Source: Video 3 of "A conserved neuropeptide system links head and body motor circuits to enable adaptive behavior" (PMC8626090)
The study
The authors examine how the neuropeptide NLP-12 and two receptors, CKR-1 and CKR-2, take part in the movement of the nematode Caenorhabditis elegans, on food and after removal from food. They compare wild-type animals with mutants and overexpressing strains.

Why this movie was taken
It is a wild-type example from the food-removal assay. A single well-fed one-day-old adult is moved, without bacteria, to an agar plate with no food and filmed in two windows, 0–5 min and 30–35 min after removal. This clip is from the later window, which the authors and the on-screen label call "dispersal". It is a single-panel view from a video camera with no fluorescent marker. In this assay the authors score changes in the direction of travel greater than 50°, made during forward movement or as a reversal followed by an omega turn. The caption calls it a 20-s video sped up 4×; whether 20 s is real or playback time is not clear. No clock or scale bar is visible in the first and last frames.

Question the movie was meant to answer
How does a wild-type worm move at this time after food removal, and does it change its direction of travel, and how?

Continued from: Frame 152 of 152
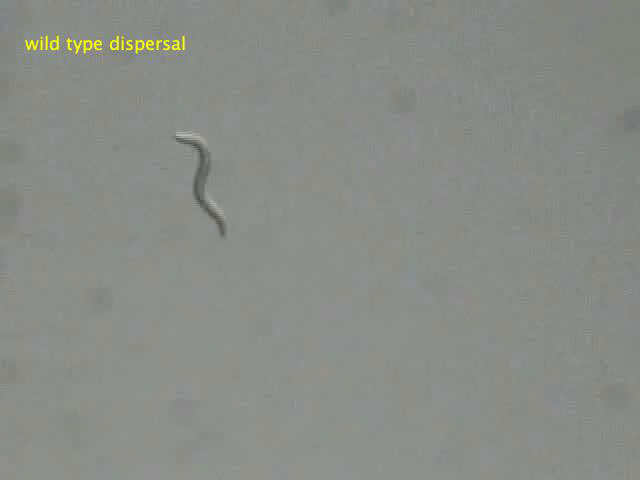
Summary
The worm's motor circuit starts alternating bends at the head and passes them tailward. The bends stay nearly fixed on the agar while the body slides through them (clearest at frames 19–26, 46–48, 88–93 and 138–139). B-type motor neurons, known to drive forward waves, probably sustain this run. Successive bends are about 0.6 body length apart and move tailward by about a fifth of a body length per frame. If 20 s is playback time, the clip covers about 80 s of real time, with a cycle of roughly 1.5 s; 20 s of real time would need about 1.4 body lengths per second, too fast for crawling.

The worm's course stays within about 20° to frame 62 (0–32 s), then it veers gently at frames 65–73 (34–38 s) and back at 80–88 (42–46 s). It very probably backs about 0.3 body length at frames 104–106 (near 55 s). It resumes with slower bends about one and a half times as deep, veers by about 30° at 112–124 (59–65 s) and eases partly back by 136. It ends in a deep head swing (80 s). Repeated position jumps are probably plate recentring: between frames 11 and 12 a mark on the agar moves with the worm. If the bends hold their place on the agar, the path is roughly 27 body lengths and nearly straight. At frames 36–38, 50–51 and 86–87 the wave almost stops as the plate moves, from short pauses or uneven frame timing. The neurons and NLP-12 signalling are not visible.

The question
The movie largely answers the question for this animal. This wild-type worm crawls mainly forward with shallow bends. It changes course gradually, with no evident turn over 50° and no omega bend. Its direction of travel ranges over nearly 50° between the extremes of the whole clip, but the largest single veer is about 30°, and its heading largely persists. The probable reversal at 104–106 reorients it little. Frame 152 tilts about 45° from frame 1, but much of that is phase and head swing, and the clip ends before its outcome. A brief backing while the head was out of view at 95–96, or during the fast recentring near 16–17, is not excluded. In other work, wild-type worms made about 16 large reorientations in the first 5 min off food and 6.5 in minutes 30–35 (PMC4148232), so one or two might be expected in 80 s and none is not unusual. In the companion early-window clip a different wild-type worm carries much deeper bends, nearly twice this worm's in angle, but it too keeps moving forward. One animal per window cannot show that turning fell or that NLP-12 is involved.

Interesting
1. The worm backs briefly without an omega turn (104–106), then bends more deeply and slowly (107–112). Reversal and turning commands may be separable, with short backing ending before the turn circuit engages and leaving only a deep forward bend. Confidence is moderate for the reversal, low for the cause. Full-rate tracking with a plate reference, plus AVA and SMD calcium imaging, would test this.

2. The head hooks sharply at frames 92, 102 and 149, yet the trunk largely keeps its course, whereas repeated hooks to one side at 115, 121 and 124 go with the largest veer. A single swing may be cancelled by the opposite half-swing, while a bias kept over several cycles steers; the single hooks could also be sampling of the environment. The swings are clear; their cause is a guess. Head-angle tracking, with SMD imaging or silencing, could separate these.

3. The worm steers by gradual veering (65–73, 80–88, 112–124), which a 50° threshold would miss. This could be gradient-guided steering or a slight dorsal–ventral bias, though the veers go both ways, which argues against a fixed bias. Confidence is moderate for the veer, low for the cause. Phase-matched curvature measured in many worms on uniform and odour-gradient plates, with dorsal and ventral sides identified, would test both.

